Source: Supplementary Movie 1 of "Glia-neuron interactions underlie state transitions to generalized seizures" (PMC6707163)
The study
The authors use calcium imaging and electrical recordings in zebrafish to follow neurons and glia before and during drug-induced seizures, and ask how the brain changes from one activity state to another.

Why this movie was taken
It is the neuronal recording, by two-photon microscopy, of a living Tg(elavl3:GCaMP6s) larva. All neurons express the calcium sensor GCaMP6s (green, brighter when calcium rises). The larva is perfused with 20 mM pentylenetetrazole (PTZ), a GABA-A receptor antagonist widely used to provoke seizures. By the methods, these larvae were 7 days old, paralysed with α-bungarotoxin and embedded in agarose; PTZ followed a 3 min baseline and whole recordings lasted 60–70 min. One panel, an optical section of the brain; regions and orientation are not labelled. The part of the recording shown, the frame interval, the playback speed and the moment PTZ arrives are not given; there is no clock or scale bar in the frames seen.

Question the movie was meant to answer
How does neuronal calcium activity behave across the brain over time when PTZ is perfused, and does it differ between places?

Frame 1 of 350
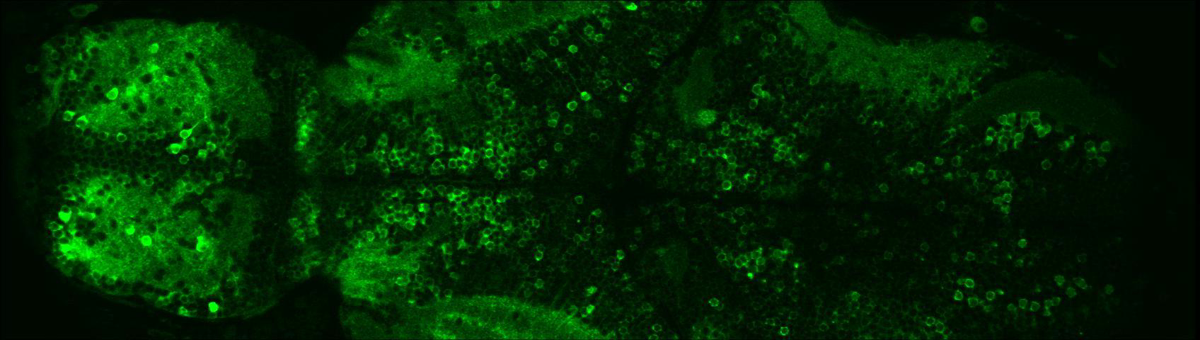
This is the brain of a zebrafish larva in horizontal section, and its shape suggests that the paired rounded lobes at one end are the telencephalon, followed by diencephalon and midbrain, then hindbrain, with the midline between the two halves. Neurons appear as rings because GCaMP6s fills the cytoplasm and is mostly kept out of the nucleus; the smooth, finely grained areas between them are neuropil, where axons and dendrites meet in synapses. When a neuron fires, calcium enters through voltage-gated channels and the sensor brightens, decaying over a second or more, so it reports bursts better than single spikes. Normally, GABA opens GABA-A chloride channels and limits how far glutamatergic excitation recruits neighbours. PTZ blocks those channels, so the experiment asks where and when this restraint fails.

At this moment the network does not look globally recruited. Most cell bodies are dim, scattered ones are bright, and the telencephalic neuropil is brighter than most of the hindbrain. A few telencephalic cells are filled without a dark nucleus, which could mean strong calcium load, high expression or poor health. One frame cannot separate activity from sensor level, so these regional differences are only a starting reference, and whether PTZ has arrived is unknown.

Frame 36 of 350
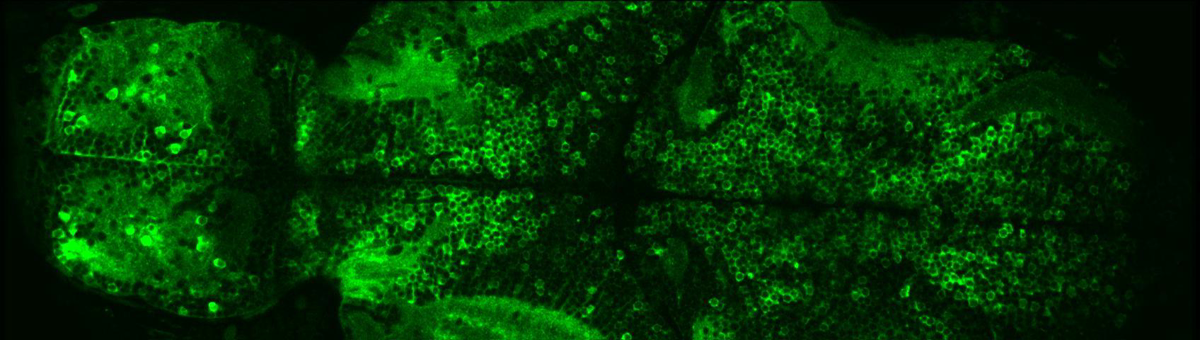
Neurons of the hindbrain are now active together. Earlier a weaker rise spread through midbrain and hindbrain and largely subsided; now most hindbrain somata on both sides are bright rings, including many previously dark, while midbrain recruitment is patchier. PTZ-weakened inhibition could let excitation spread this way, but a strong arousal or attempted-movement burst could too, and with PTZ timing unknown I would not yet call this a seizure.

The telencephalon does not join: its neuropil dims, suggesting less synaptic activity there. At the same moment a line lights up along its midline, with fine branches reaching into the lobes, and its outer borders brighten. This resembles radial glia, whose bodies line the ventricle and whose processes reach the brain surface. Some elavl3 lines probably express in such cells, so not every signal here need be neuronal. Neighbouring neurons stay in place, arguing against a large focus shift. In other larval zebrafish work, noradrenaline triggers widespread glial calcium, a possible link.

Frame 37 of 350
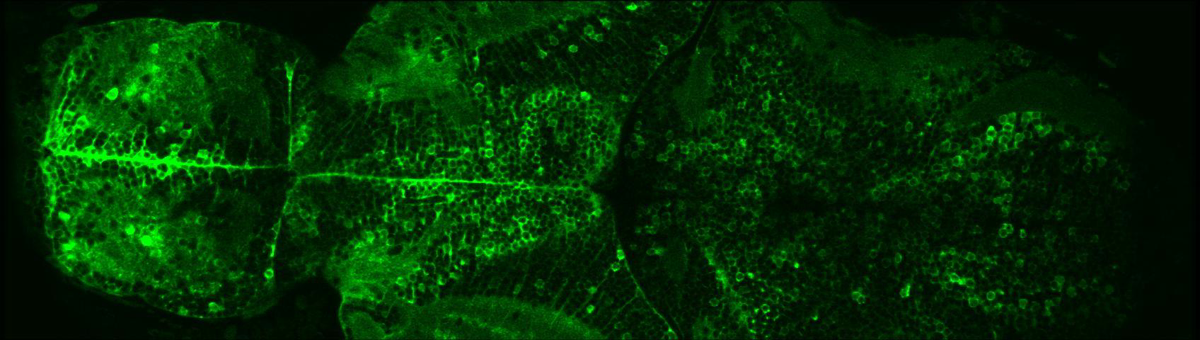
Radial glia-like cells now take over from the neurons. The line along the telencephalic midline has become intensely bright and has extended along the ventricle through diencephalon and midbrain to the hindbrain border. Thin processes run out from it between dark neuronal somata, and fibres fan through the midbrain. Somata at the telencephalic midline stay in place, so a focus shift is unlikely to explain this. Continuous, process-filling calcium fits a ventricular glial network better than scattered firing neurons, though without a glial marker it remains an inference.

Meanwhile the hindbrain burst collapses to patches, mainly caudal and lateral, and telencephalic and midbrain neuropil dims, while some midbrain somata stay bright. Glia may be responding to transmitter or noradrenaline released with the burst. In other larval zebrafish, noradrenaline raises calcium in radial astroglia after a delay, and their ATP, converted to adenosine, then suppresses swimming through inhibitory hindbrain neurons (PMC12265949). A paralysed larva whose swim attempts fail could be in a similar state, but the burst has already collapsed in the frame where the glia-like signal peaks, so ordinary burst ending and sensor decay explain it as well. The hindbrain midline does not light up, so the visible glia-like rise is regional.

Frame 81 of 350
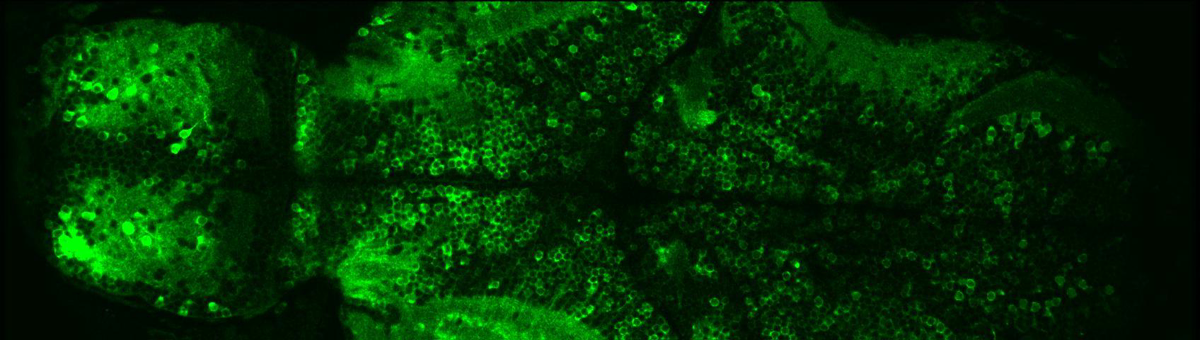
The glia-like cells go quiet and the hindbrain and midbrain settle into repeated brief bouts of shared activity. The bright ventricular line and its branches fade over about six frames while neighbouring telencephalic somata stay recognisable, so this was a reversible calcium rise and not fixed expression. Four times (frames 51, 56, 64 and 70) midbrain and hindbrain neurons on both sides brighten together for a frame or two, adding roughly a half to three quarters to caudal hindbrain signal, then subside. Shared drive such as arousal or attempted swimming could produce this, with or without PTZ.

Two of these bouts are followed, two frames later, by a weaker glia-like signal along the caudal telencephalic midline and some border processes (frames 58–59 and 66–67); the other two are not. Neuronal bursts therefore probably can recruit the glia-like cells but need not.

Telencephalic neuropil recovers as the large glia-like signal ends, and an anterolateral cluster in one lobe stays mostly bright but waxes and wanes. Release from glial suppression could explain the recovery, but ordinary return to spontaneous activity fits equally well. At the end midbrain is active on both sides and caudal hindbrain is sparse: nothing here looks like a generalised seizure, and whether PTZ is acting remains open.

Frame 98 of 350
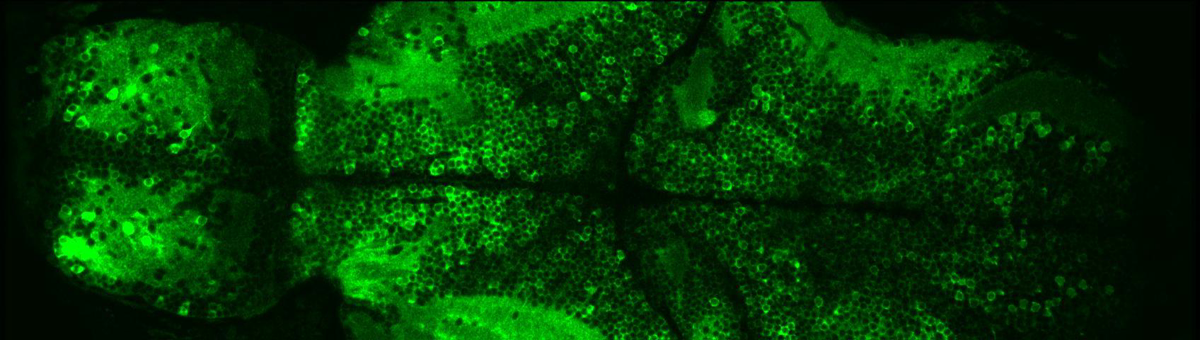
The network stays in patchy activity for most of this interval, then in the last frame begins to change character. The anterolateral telencephalic cluster partly switches off and on again: it dims to fewer cells, then refills its somata and adjacent neuropil until it is about as bright as before. Recurrent excitation followed by recovery from fatigue or inhibition could produce such bouts, as could intermittent input, possibly olfactory given its position.

Twice (frames 82 and 88) midbrain and hindbrain neurons brighten together weakly on both sides and subside, repeating the earlier bouts. A thin branched process also appears beside the telencephalic midline and fades, perhaps one radial glia-like cell or a neurite. The ventricular line stays dark, so weak shared excitation does not necessarily recruit the glia-like network.

The rise in the last frame has a different pattern. Diencephalic and lateral midbrain signal jumps by over 40% and rostral hindbrain by a third, so that evenly lit somata outline the midbrain–hindbrain border, while caudal hindbrain gains less than in the earlier bouts. Cells keep their places and outlines, so this is recruitment and not a changed plane. Excitation is probably building in diencephalon, midbrain and rostral hindbrain, although one frame alone cannot say where it leads.

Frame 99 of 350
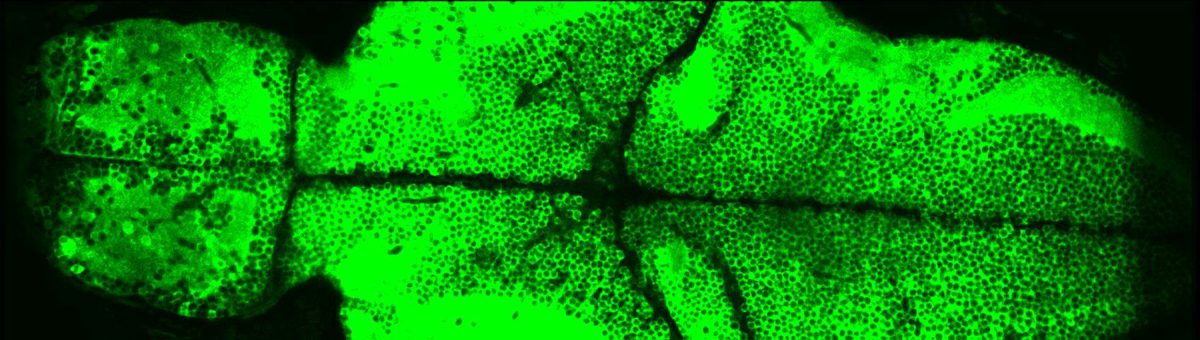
The network now tips into a generalised, seizure-like state. The patterned rise of the frame before becomes near-complete recruitment within one frame interval: almost every midbrain and hindbrain soma on both sides becomes a bright ring around a dark nucleus, and neuropil brightens strongly, saturating in places, so peak levels cannot be ranked. Because diencephalon, lateral midbrain and rostral hindbrain rose first, with caudal hindbrain and caudal telencephalon lagging, the spread looks staged from those regions outward; the frame interval hides any finer origin. Landmark telencephalic cells stay in place, so a focus shift cannot explain this. PTZ-weakened inhibition probably lets recurrent glutamatergic excitation recruit neighbours and long-range targets almost without limit.

The telencephalon joins unevenly. Its caudal part, dim before, lights up strongly, while the anterior part changes less and the anterolateral cluster shrinks and dims. That cluster may have weaker excitatory input, remaining inhibition or exhausted firing, and it does not look like the trigger. A thin glia-like line appears along the anterior telencephalic midline, but the ventricular midline through midbrain stays dark, so this neuronal surge is not yet matched by a comparable glial wave.

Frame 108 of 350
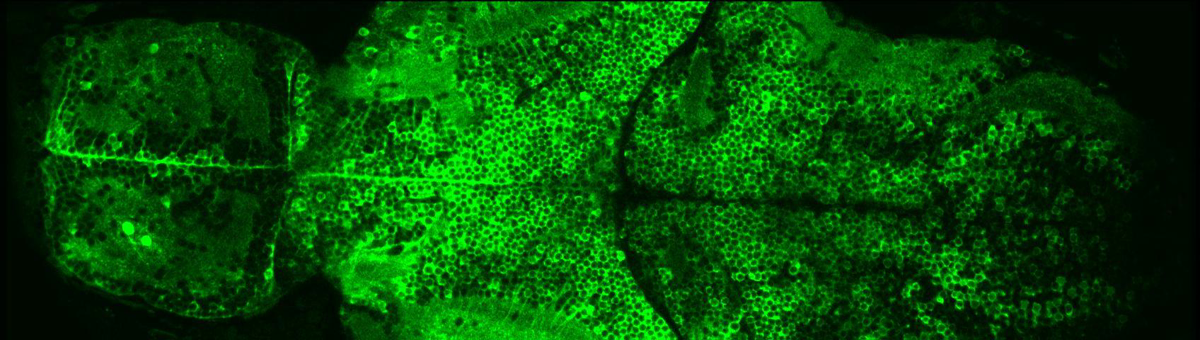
The seizure-like discharge now weakens region by region as the glia-like cells switch on. Telencephalic neuropil collapses first, within about two frames, and sinks to little more than half its level before the discharge, while the midline line and its branches become intense; a thinner line continues along the ventricle through midbrain, and fine radial fibres emerge laterally there as neuronal signal falls. The glial wave that was missing therefore followed one to two frames after the neurons, repeating the order of the earlier burst.

Caudal hindbrain then breaks into scattered rings, rostral hindbrain and diencephalon follow, and midbrain somata stay bright longest. Neuropil dims before many somata, probably because cell bodies clear calcium more slowly after synaptic drive stops.

Glial suppression could explain the telencephalon, but the hindbrain fades with its midline still dark, and the midbrain persists beside active glia. Transmitter depletion, depolarisation block or potassium-driven hyperpolarisation probably contribute. Two nucleus-filled telencephalic cells that were bright before the discharge, and went dark as it took hold, return to full brightness against the quiet neuropil. They were evidently silenced while the network fired and not damaged, perhaps by remaining inhibition or depolarisation block.

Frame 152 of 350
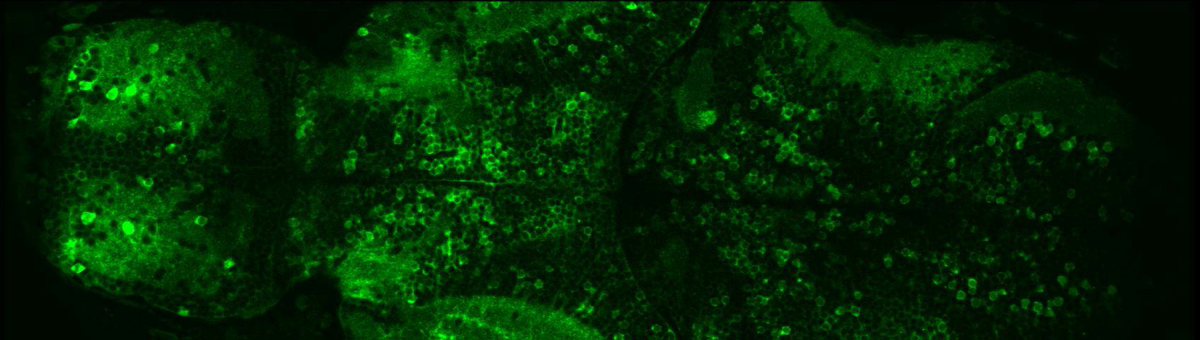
The seizure-like discharge flares again several times before the network falls into relative quiet, so the weakening I described was only a pause. At frames 109–110 diencephalon, midbrain and hindbrain are recruited again almost completely, caudal hindbrain included, with near-saturated caudolateral neuropil. The caudal telencephalon rejoins too, although its midline glia-like line is still bright, so active glia-like cells do not keep it silent. Smaller rebounds follow at 113 and 119–120. Caudal telencephalon takes part in both, but caudal hindbrain barely joins, so the two ends of the brain already recover differently. The ventricular line fades meanwhile through midbrain, diencephalon and telencephalon.

By frame 122 recruitment collapses to scattered somata, probably through synaptic depression or hyperpolarising currents after intense firing. Telencephalic neuropil stays at little more than half its level before the discharge and recovers only slowly, over about twenty frames, with anterolateral somata bright in one lobe and then in both. The weak bilateral bouts of midbrain and hindbrain seen earlier do not return here, a further sign of post-discharge depression. Many of the same midbrain neurons stay bright throughout, suggesting tonic firing, slow calcium clearance or high sensor expression. A short midbrain ventricular segment brightens late without a new burst.

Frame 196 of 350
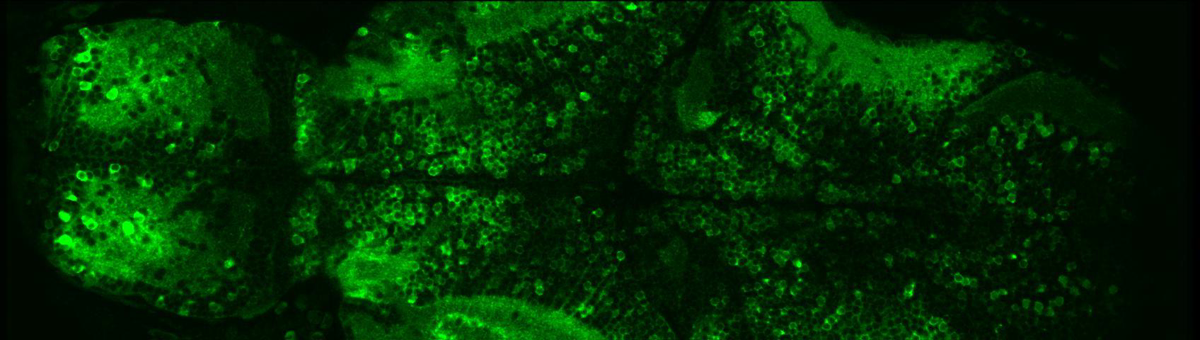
The network stays in a long interval of patchy activity, without another generalised burst, while one telencephalic lobe grows more active than its partner. Its anterolateral cells and adjacent neuropil flare first. The brightest patch then eases, but signal spreads across more of that lobe's neuropil, and several somata along its edge become and stay bright. The opposite lobe changes less. Landmark cells stay in place, so this is probably recurrent local excitation, perhaps with olfactory input, that remaining inhibition or weak commissural coupling keeps mainly on one side.

One cell stays filled, nucleus included, throughout, which favours sustained calcium load or poor health over a firing bout.

The short midbrain ventricular signal fades early, and no glia-like wave follows, so strong local telencephalic activity does not necessarily trigger one. Late on (frames 188 and 195) midbrain and hindbrain neurons brighten together on both sides for a frame or two, by up to about a third, as they did in the bouts before the first discharge. Weak shared excitation of these regions has therefore recovered from post-discharge depression, though it still fades by itself.

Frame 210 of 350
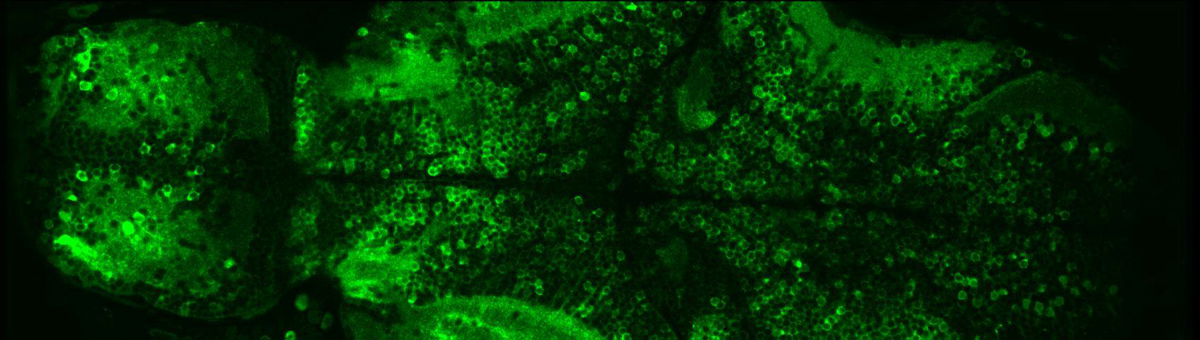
The network remains in patchy, regional activity, and the telencephalon changes most: in the more active lobe, the anterolateral cells and adjacent neuropil ignite at the end of the interval, to near saturation. One bright cell there had already dimmed early on, so firing shifts between small groups while the lobe as a whole does not escalate. The opposite lobe's anterolateral somata also brighten in that same last frame, which weakens my idea that activity is confined to one side. Shared olfactory input or commissural excitation could link them, but one coincidence cannot establish it.

Several somata beside the telencephalic midline switch on and stay bright, while a thin process at the anterior edge of the opposite lobe brightens and fades; it may be a neurite or glia-like.

Midbrain and hindbrain neurons rise together modestly midway (frames 200–205), repeating the weak bilateral bouts but lasting longer; the steady cell positions make drift an unlikely cause. As this rise eases, a short ventricular segment in diencephalon and midbrain lights and fades without a wider wave. Local glia-like activity therefore again follows shared neuronal activity, although a chance association is possible.

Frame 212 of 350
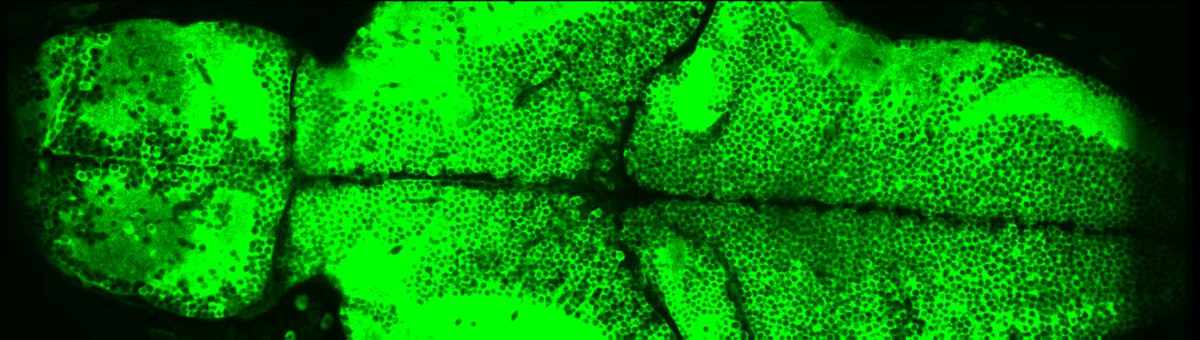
The network enters a second generalised, seizure-like discharge, and its spread is staged over two frames. Diencephalic, midbrain and hindbrain neurons on both sides light up first, nearly every soma becoming a ring, while the telencephalon barely responds: only a few somata appear in its dark caudal part. One frame later that caudal part fills with active cells and its neuropil saturates, as does caudolateral hindbrain neuropil. The first discharge was staged in the same way, but its opening step was weaker. PTZ-weakened inhibition probably lets excitation reach the telencephalon from behind over ascending projections, although a higher local threshold to shared drive would give the same delay. Other zebrafish work differs on this order: PTZ events imaged faster spread from front to back (PMC6424556), whereas in a glutamate-transporter mutant the forebrain joined last (PMC9297858).

The anterolateral telencephalic cluster, which flared just beforehand, shrinks as the other regions ignite. It could have been an early sign, but it does not sustain or lead the spread, and anterior telencephalic neuropil brightens less than the caudal part.

Thin glia-like lines brighten along the telencephalic midline and one lobe's anterior edge, while the midbrain ventricle stays dark. As in the first discharge, neurons lead any wider glial wave.

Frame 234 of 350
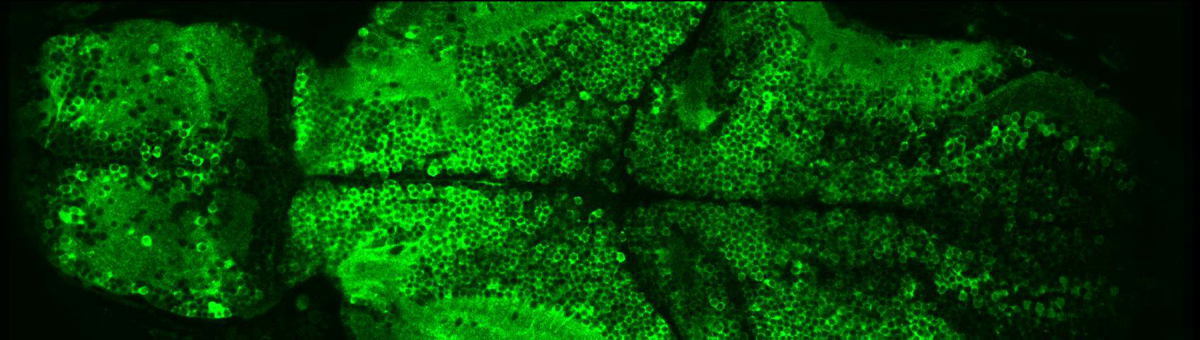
The second discharge now takes in the whole telencephalon and then winds down through repeated relapses. For about three frames (213–215) the anterior-central neuropil, which changed little in the first discharge, rises to near saturation in both lobes along with the caudal part. In the same frames the ventricular glia-like line becomes intense through telencephalon, diencephalon and midbrain, repeating the lag of one to two frames behind the neurons; the hindbrain midline again stays dark. Telencephalic neurons thus fire hardest beside fully bright glia-like cells, which weakens my idea that glial calcium silences this region; excitation by glia, or both responding to the same transmitter and potassium, fits no worse.

Telencephalic signal drops at 216 while the line is still bright, then ignites again at 218 and 221 together with caudal hindbrain and its caudolateral neuropil, and more weakly at 223. Distant regions therefore still share bouts of excitation. After that caudal hindbrain largely drops out, leaving scattered rings, and the line fades. Diencephalon and midbrain keep rebounding every few frames, with smaller telencephalic echoes, and again last longest. This repeated order suggests regional differences in excitability or recovery, although slow calcium clearance may contribute.

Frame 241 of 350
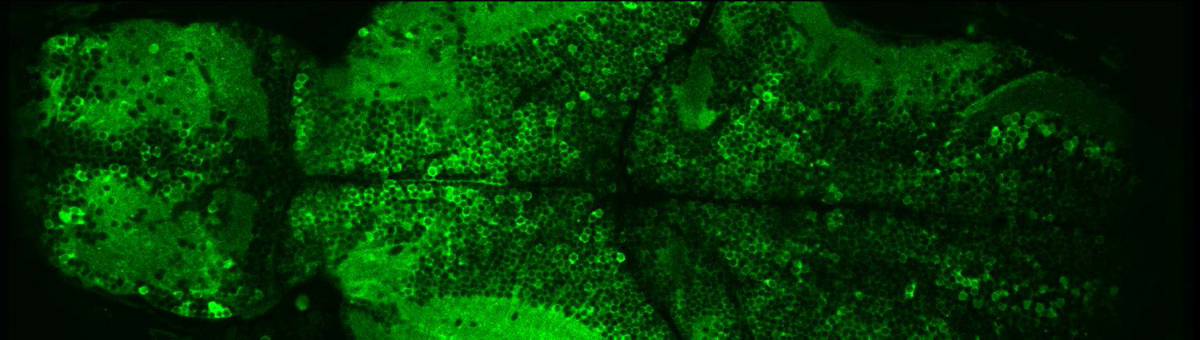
The diencephalon and midbrain give a last flare before the second discharge stops, so the easing I described earlier was only a pause. On both sides nearly all their somata brighten and lateral neuropil saturates, and a neuropil patch in rostral hindbrain joins. Telencephalon and caudal hindbrain respond little, which makes a separate midbrain-diencephalic capacity for re-excitation likely, with the other circuits probably still refractory.

Within a few frames recruitment collapses to scattered rings and neuropil darkens through midbrain and hindbrain, suggesting that synaptic drive falls broadly. Somata beside the ventricle and some in caudal hindbrain stay bright, from continued firing or slow calcium clearance. No new glia-like wave precedes this stop; a short midbrain ventricular segment merely persists and brightens somewhat, so synaptic depression or hyperpolarising currents seem likelier causes.

In the last frame, signal rises again: lateral midbrain neuropil nearly doubles and diencephalon and rostral hindbrain gain about a third, while caudal hindbrain changes little. The pattern resembles the frame just before the first discharge much more than the weak hindbrain-wide bouts, so this is more likely renewed build-up than returning background.

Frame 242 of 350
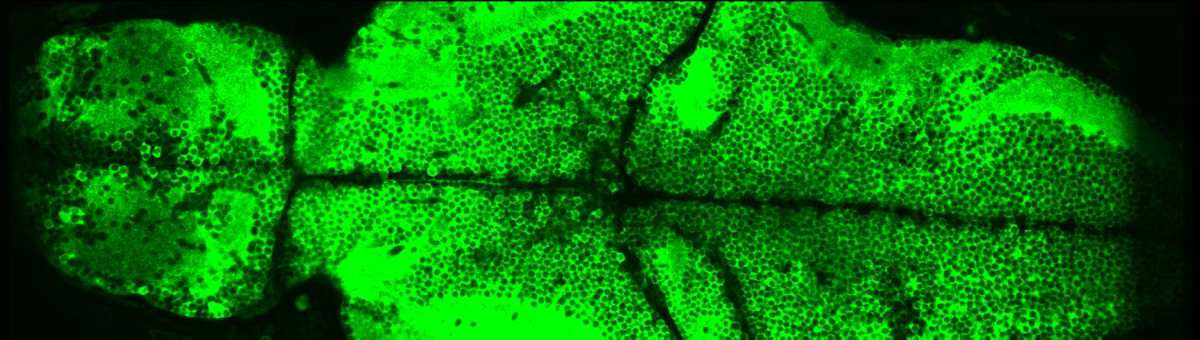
The network enters a third generalised, seizure-like discharge only a few frames after the second collapsed. Within one frame interval, nearly every diencephalic, midbrain and hindbrain soma on both sides becomes a bright ring and neuropil saturates in places. Whatever stopped the last discharge, such as synaptic depression or hyperpolarising currents, has evidently worn off enough for recurrent excitation to spread again under probably weakened GABA-A inhibition. The rise one frame earlier was its opening step: diencephalon, lateral midbrain and rostral hindbrain again led, as before the first discharge.

Caudal telencephalon ignites one frame after that step, as in both earlier onsets, so its circuits are no longer refractory. Central anterior neuropil hardly changes, unlike its saturation during the second discharge, and one lobe's anterolateral cluster remains bright instead of shrinking. How far excitation invades the anterior telencephalon therefore varies between discharges.

No glia-like wave accompanies the onset. The short midbrain ventricular segment keeps about the same brightness and is only harder to see against the surrounding neurons.

